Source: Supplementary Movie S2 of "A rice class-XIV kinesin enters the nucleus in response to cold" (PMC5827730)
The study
The authors characterise OsDLK, a rice kinesin (motor protein) related to Arabidopsis ATK1 and ATK5. They express it as a GFP fusion in tobacco BY-2 suspension cells and examine where it is during the cell cycle, how it behaves, and what overexpression does.

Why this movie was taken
It belongs to the time-lapse study of the kinesin in living cells. It shows an interphase BY-2 cell stably expressing full-length OsDLK-GFP under the constitutive 35S promoter. There is one panel and one channel: white is OsDLK-GFP. Microtubules, DNA and cell outline are not separately labelled. The paper links this movie to the cell cortex; no structure is labelled in the frames. No treatment is mentioned. The printed clock runs from 02.694 to 24.549, read as seconds because the matching figure uses seconds; with 74 frames this is about 0.3 s per frame. Scale bar 10 µm. Imaging was probably by spinning-disc confocal, but this is not stated for this movie.

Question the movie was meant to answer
How is the OsDLK-GFP signal arranged in an interphase cell, and does its position or brightness change over these seconds; if so, where, in which direction and how fast?

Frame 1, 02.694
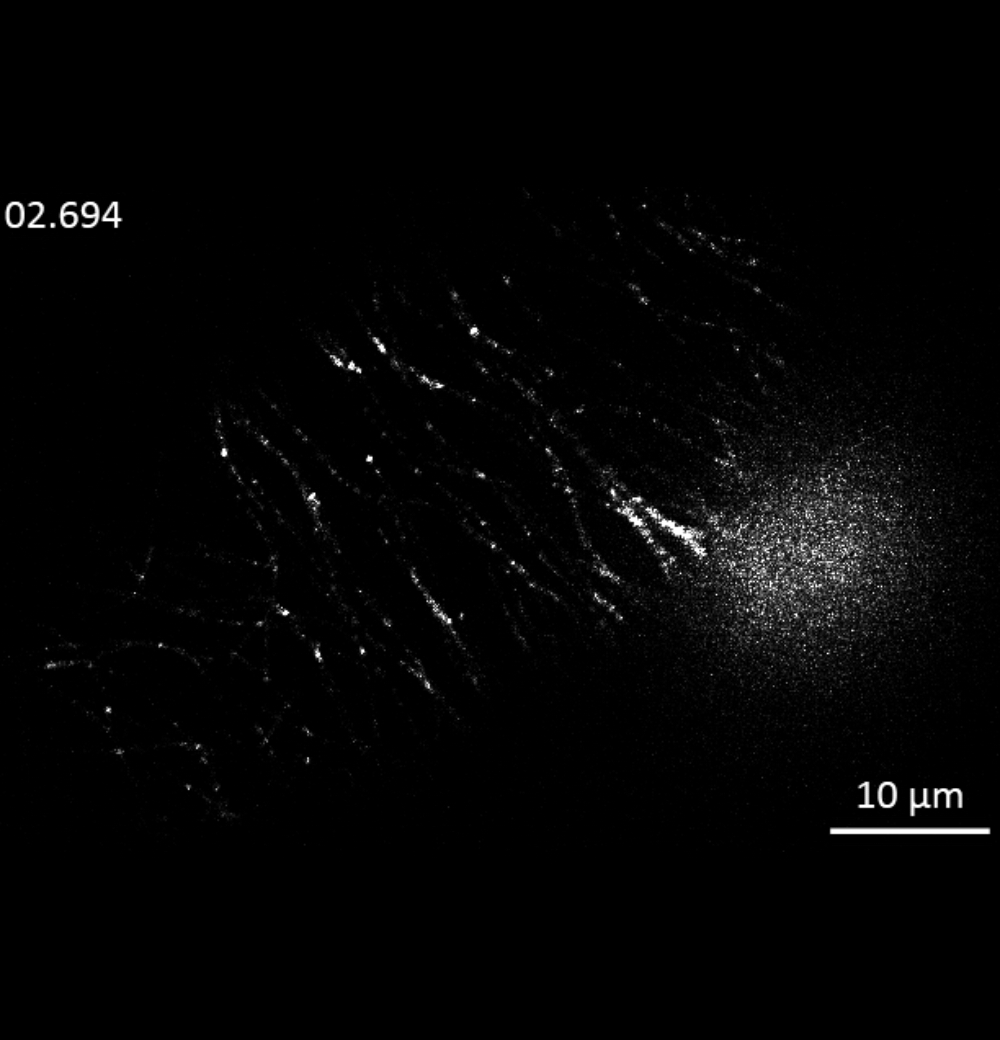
In this interphase BY-2 cell, OsDLK-GFP is unevenly distributed along a set of thin, roughly parallel filaments, most of them probably cortical microtubules lying just beneath the plasma membrane. In interphase plant cells these microtubules grow and shrink at their ends, bundle where they meet, and guide cellulose deposition. Class-XIV kinesins generally use ATP to walk toward microtubule minus ends, and many can crosslink neighbouring microtubules; Arabidopsis ATK5 also gathers at growing plus ends.

Here the motor forms beaded tracks with brighter clusters and short streaks, so it does not coat the filaments evenly. Two thick, converging streaks carry the most signal, perhaps because motors have accumulated there or several microtubules are bundled. Beside them lies a diffuse, rounded pool of OsDLK-GFP over 10 µm wide, without filaments. Its size and blurred edge suggest a nucleus below the focal plane, but no DNA marker confirms this, and a cytoplasmic pool is possible. The 35S promoter may also raise motor levels and exaggerate binding or bundling.

One frame cannot show movement. The following seconds will test whether clusters stay put, travel along the filaments, or follow growing ends. Without labelled microtubules, direction alone will not reveal polarity.

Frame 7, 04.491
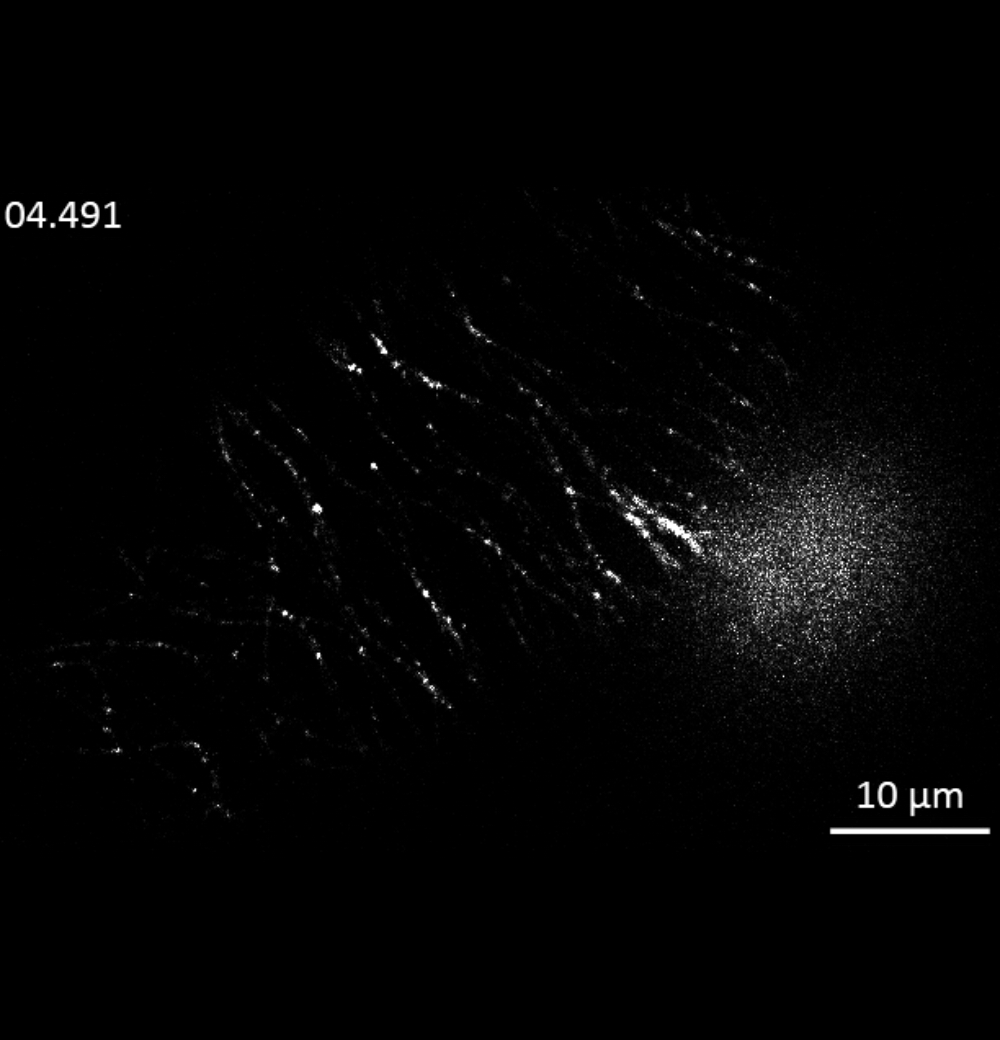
OsDLK-GFP is redistributing on a filament array that hardly moves, so over these 1.8 s the motors, rather than their tracks, account for most of the change. Some clusters brighten, including a compact one near the end of a filament beside the thick streaks. Others fade: one bright bead gives way to a fainter streak along its filament. Motors binding, detaching and regrouping would explain this, although small focus changes can also alter brightness.

Three clusters in the middle of the array advance about 0.5–0.8 µm in the same general direction, roughly 0.3–0.45 µm/s, while other spots stay put, which argues against drift of the whole cell. One is bright and isolated, one is its brighter neighbour, and one is a dim bead beside the brightest mid-array streak. In Arabidopsis, cortical microtubule plus ends grow at about 0.12 µm/s and shrink at about 0.3 µm/s (PMC5443160), so growth does not fit. The isolated and dim clusters have faintly labelled filament ahead but none behind, as expected if motors ride a shrinking end. The neighbour has labelled filament on both sides and may be walking.

The thick streaks and the diffuse pool persist, consistent with steady motor accumulation and a stable reservoir.

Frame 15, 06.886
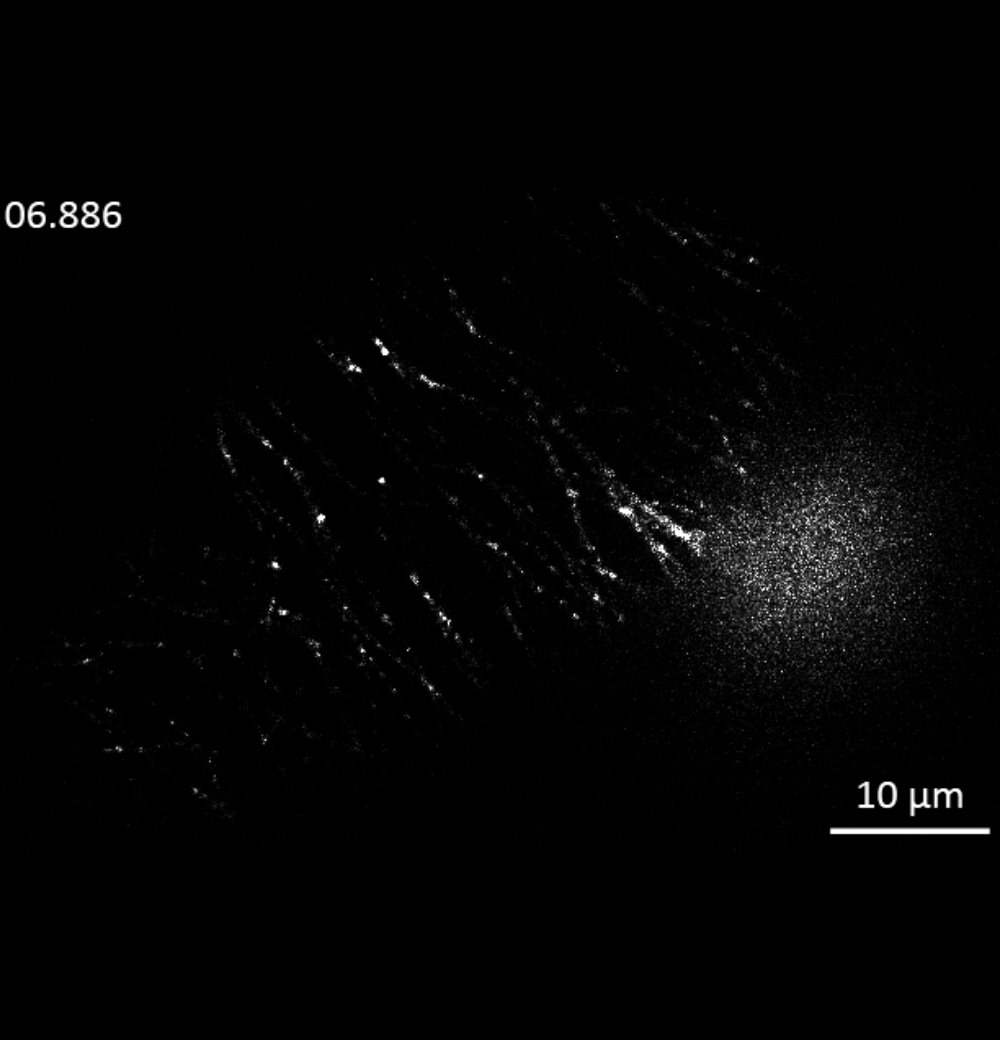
OsDLK-GFP clusters are now clearly travelling along a nearly fixed filament array, which strengthens the earlier hint of motor movement. The isolated mid-array cluster advances steadily by about 1.1 µm in 2.4 s, roughly 0.45 µm/s, and the dim cluster beside the brightest streak keeps pace at about 0.43 µm/s. The neighbour, on the next filament, moves more slowly in the same general direction, about 0.3 µm/s. Several other clusters hold position within a few tenths of a micrometre, so neither cell drift nor bulk streaming explains the movement.

These speeds are too fast for typical plus-end growth, but a shrinking microtubule end could match them. The isolated and dim clusters still sit at the rear limit of a faint filament, with label ahead and none behind, so motors held at shrinking ends fit best; walking motors that clear the track behind them remain possible. The neighbour leaves labelled filament behind it, which favours motors walking along a persistent track or bundle. If OsDLK walks toward minus ends, as expected for its class, and the shrinking ends are plus ends, all three filaments probably share polarity.

The converging streaks keep their forked layout while bright patches shift within them, consistent with motor exchange or redistribution on stable bundles. The diffuse pool stays put.

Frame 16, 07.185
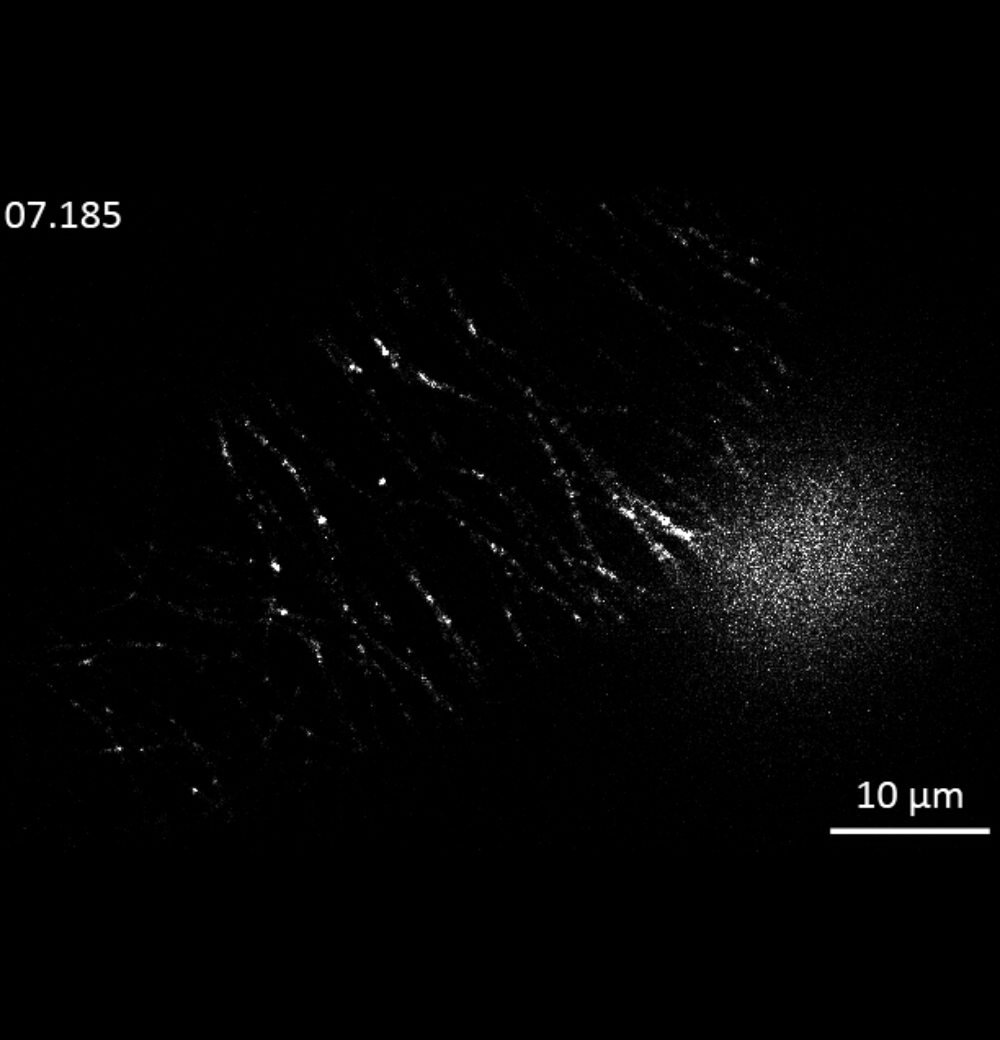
OsDLK-GFP stays bound to the same nearly fixed filament array, and no new directed movement can be established over this 0.3 s. At the 0.3–0.45 µm/s measured earlier, a motor cluster would advance only about 0.1 µm, which is too close to the positional uncertainty here. The most compact clusters stay within about 0.1–0.2 µm, so the earlier speeds are neither strengthened nor weakened.

The diffuse pool and the filaments far from it brighten together by nearly a fifth. Motors could hardly load every site at once, so illumination or detection probably fluctuated, which can explain why several filaments look more continuous. Against this rise, a compact bead on one arm of the converging streaks gives way to a more spread-out patch and a bead beside the pool dims. Rapid motor exchange or short-range movement could cause these local losses, but a single-frame change could equally be photon noise. The forked layout survives, which suggests that the underlying bundles are stable even while their motor load appears to vary. The pool keeps its place and extent.

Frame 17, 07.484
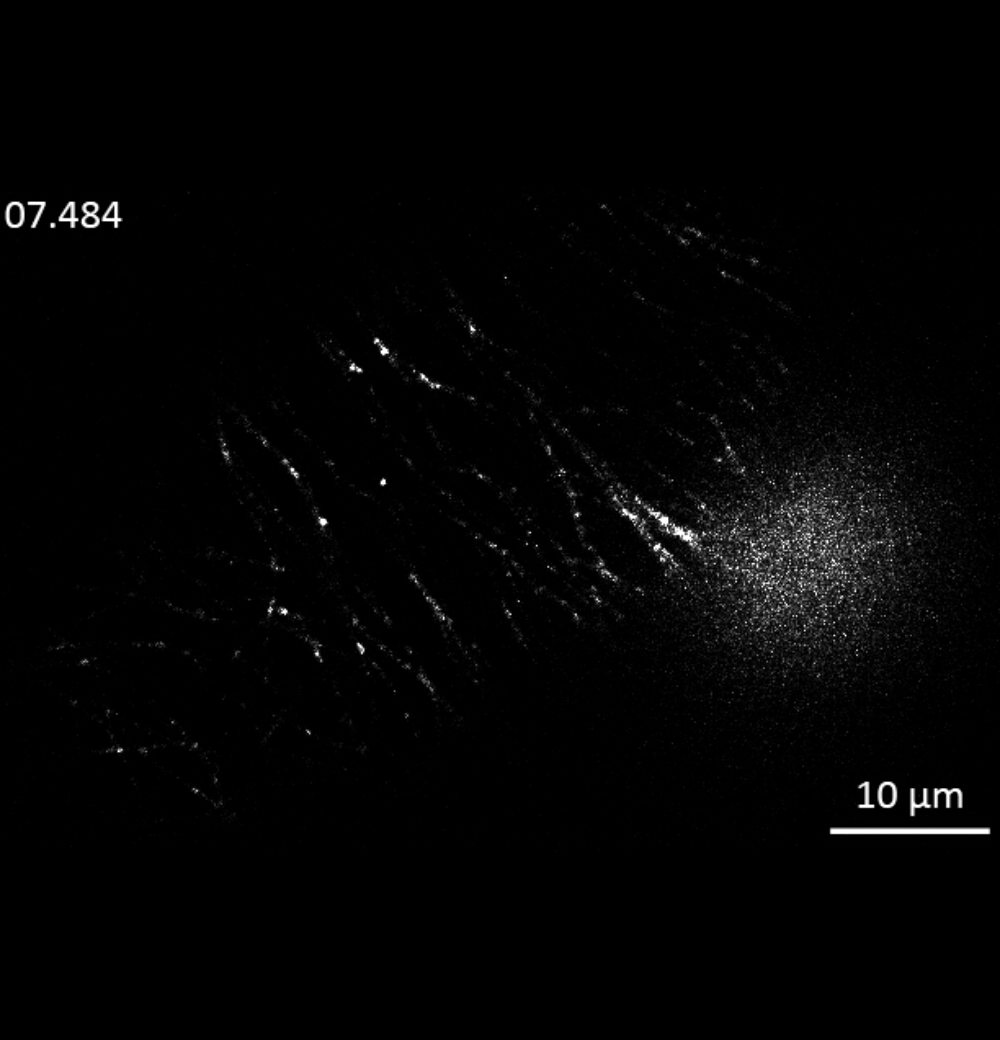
OsDLK-GFP stays on the same filament layout, and its local brightness changes much more than its position over this 0.3 s. The compact clusters in the middle of the array move no more than about 0.1–0.2 µm, too little to test the earlier speeds. One bright bead on a crossing filament fades almost completely, while another spot brightens about 3 µm away. Covering that distance in one frame would need more than twenty times the measured speed, so motors binding and detaching locally, or flicker, are likelier than one cluster travelling between them.

The diffuse pool and the filaments far from it dim together by about 15–18%, undoing the rise of the previous frame. Because all compartments change at once, a fluctuation in illumination or detection is the simplest reading, and the pool's dimming is no evidence that motors leave it for nearby filaments. The forked streaks keep both arms, so their motor-rich bundles appear stable.

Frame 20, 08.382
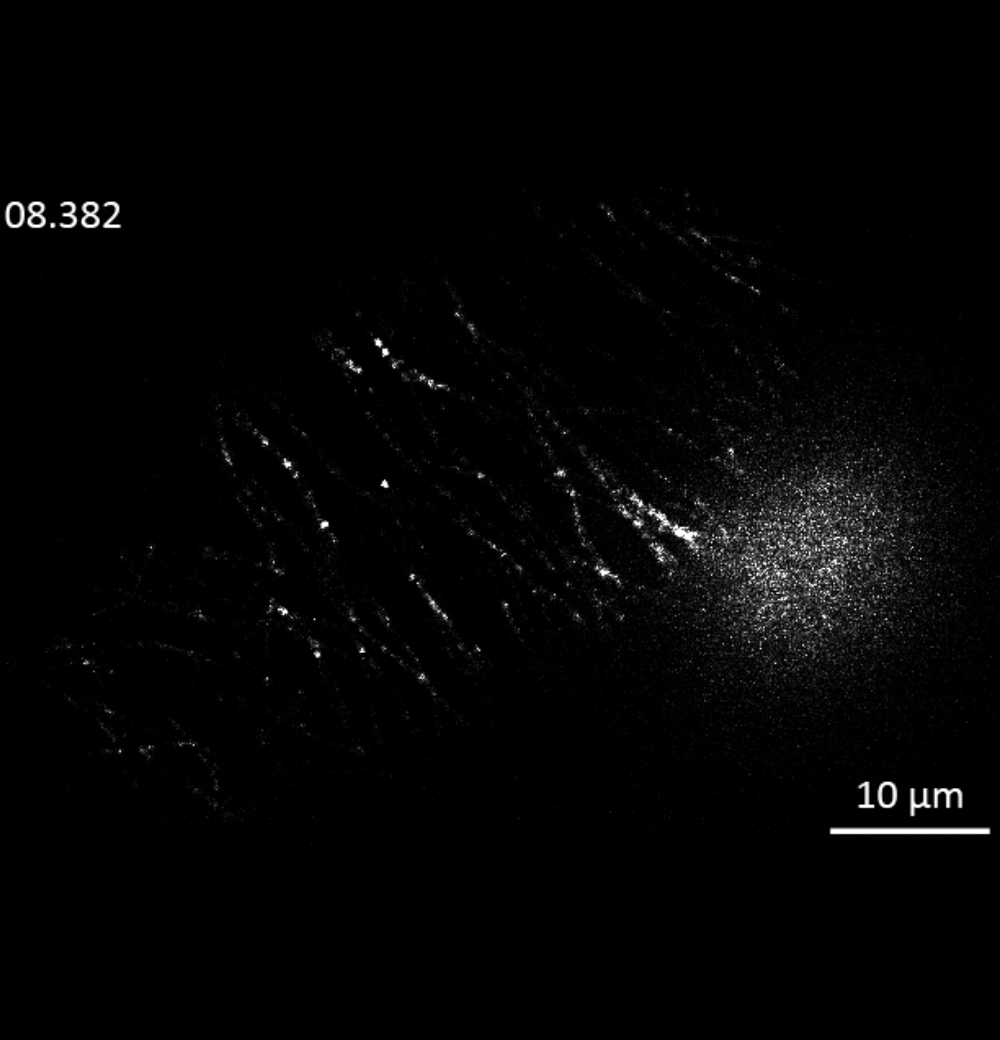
OsDLK-GFP is concentrating at particular sites along its fixed filaments, while two of the three travelling clusters slow. On the filament beside the forked streaks, a loose patch near the end becomes a compact bright cluster, and another spot higher on the same filament brightens too. Both stay in place and persist for most of the 0.9 s, so they are more than single-frame flicker. The filament end also brightened earlier, so motors probably gather there repeatedly, by arriving along the track and stalling or by binding locally. Without a microtubule label, the end's polarity is unknown.

The isolated mid-array cluster and its neighbour advance only about 0.2 µm each, in their earlier direction. That is roughly 0.2 µm/s, so both seem to have slowed, though the step is near the measurement limit. The dim cluster beside the brightest streak keeps its pace, covering about 0.35 µm at roughly 0.4 µm/s, so the slowing is not shared by the whole cell.

The pool and the array regain part of the brightness lost in the previous frame together, so that brief dimming did not mark a lasting transfer of motors.

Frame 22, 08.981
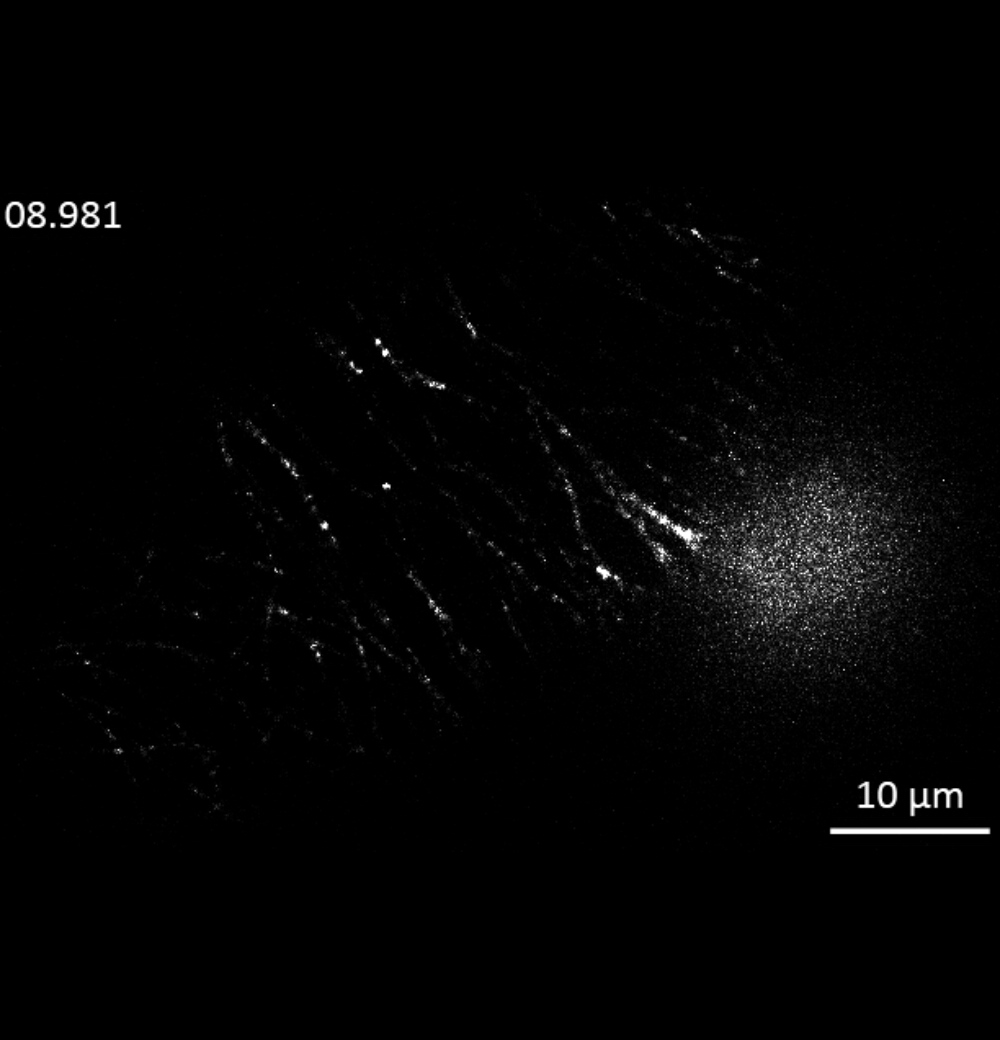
OsDLK-GFP is holding at favoured sites on the fixed array while its load elsewhere redistributes. The compact cluster near the end of the filament beside the forked streaks remains and becomes brighter over this 0.6 s, supporting an accumulation there. The spot higher on the same filament fades within the first half of the interval, so the earlier note gave it too much weight as a stable site. Another cluster brightens without moving on the neighbouring filament leading into the fork. Motors could be pausing or binding there, perhaps where microtubules meet, but the motor signal alone cannot show which.

The isolated mid-array cluster and the dim one each creep forward about 0.15 µm, and the neighbour less than 0.1 µm. All three steps are near the measurement limit; the neighbour's is the smallest and fits a cluster coming to rest.

One arm of the fork looks more continuous but keeps its bright tip in place, suggesting motor redistribution on a stable bundle. The diffuse pool shows no clear change in extent.

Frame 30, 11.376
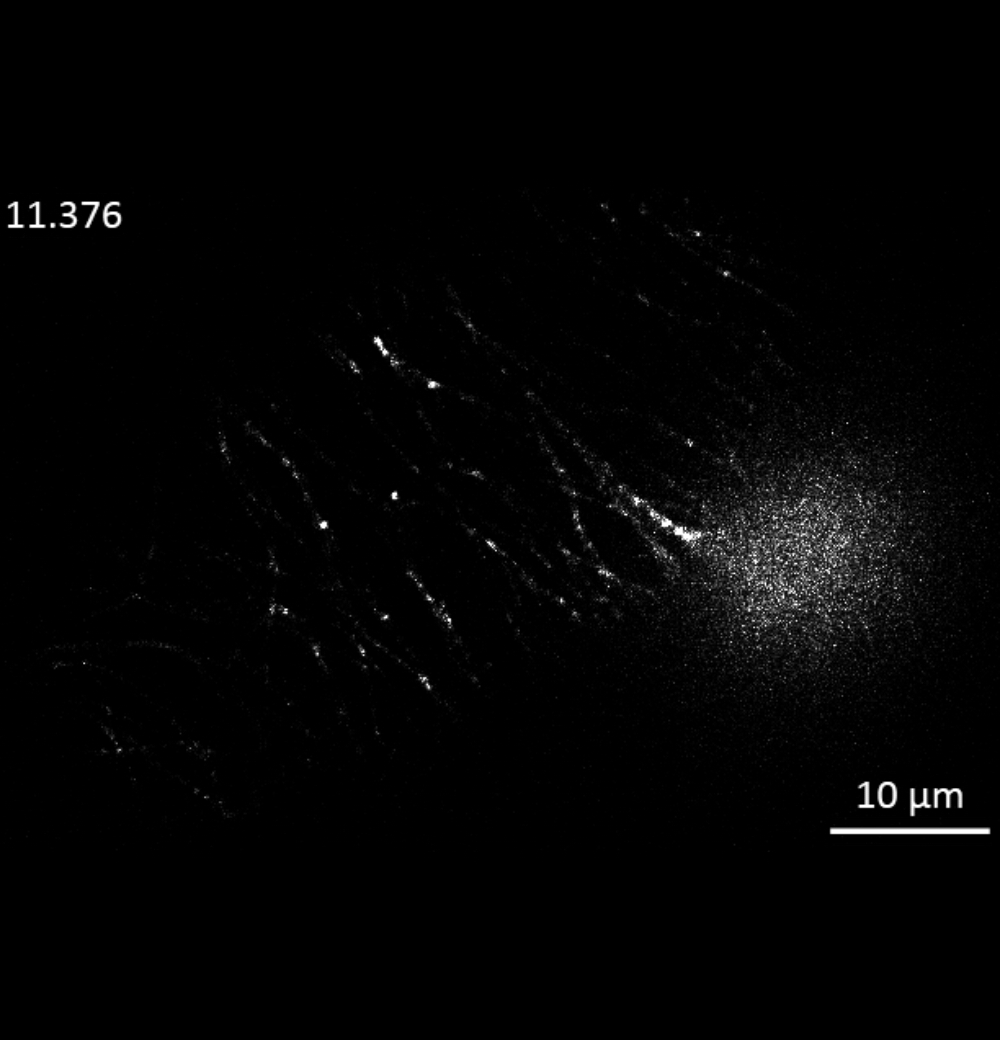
Two clusters keep moving while their neighbour has stopped, so OsDLK-GFP clusters on this array move independently. The isolated mid-array cluster speeds up again, advancing about 0.8 µm in its earlier direction in small steady steps, averaging roughly 0.34 µm/s. The dim cluster covers about 1.1 µm at roughly 0.45 µm/s and fades close to background. Both keep dark track behind them, still consistent with motors carried on shrinking microtubule ends. The neighbour comes to rest at about 9 s and remains bright, perhaps held by an obstacle or crossing microtubule. Its stop argues against drift of the cell as the cause of the others' motion.

The cluster near the filament end beside the fork spreads and dims within 0.3 s, partly re-forms, then weakens again at the same place. The earlier accumulation is therefore better read as a favoured site whose motor load fluctuates, probably through binding, release and short-range movement.

One fork arm keeps its heavy load while the other gradually dims, so motor occupancy may differ between bundles, although a focus change could contribute. The diffuse pool is essentially unchanged.

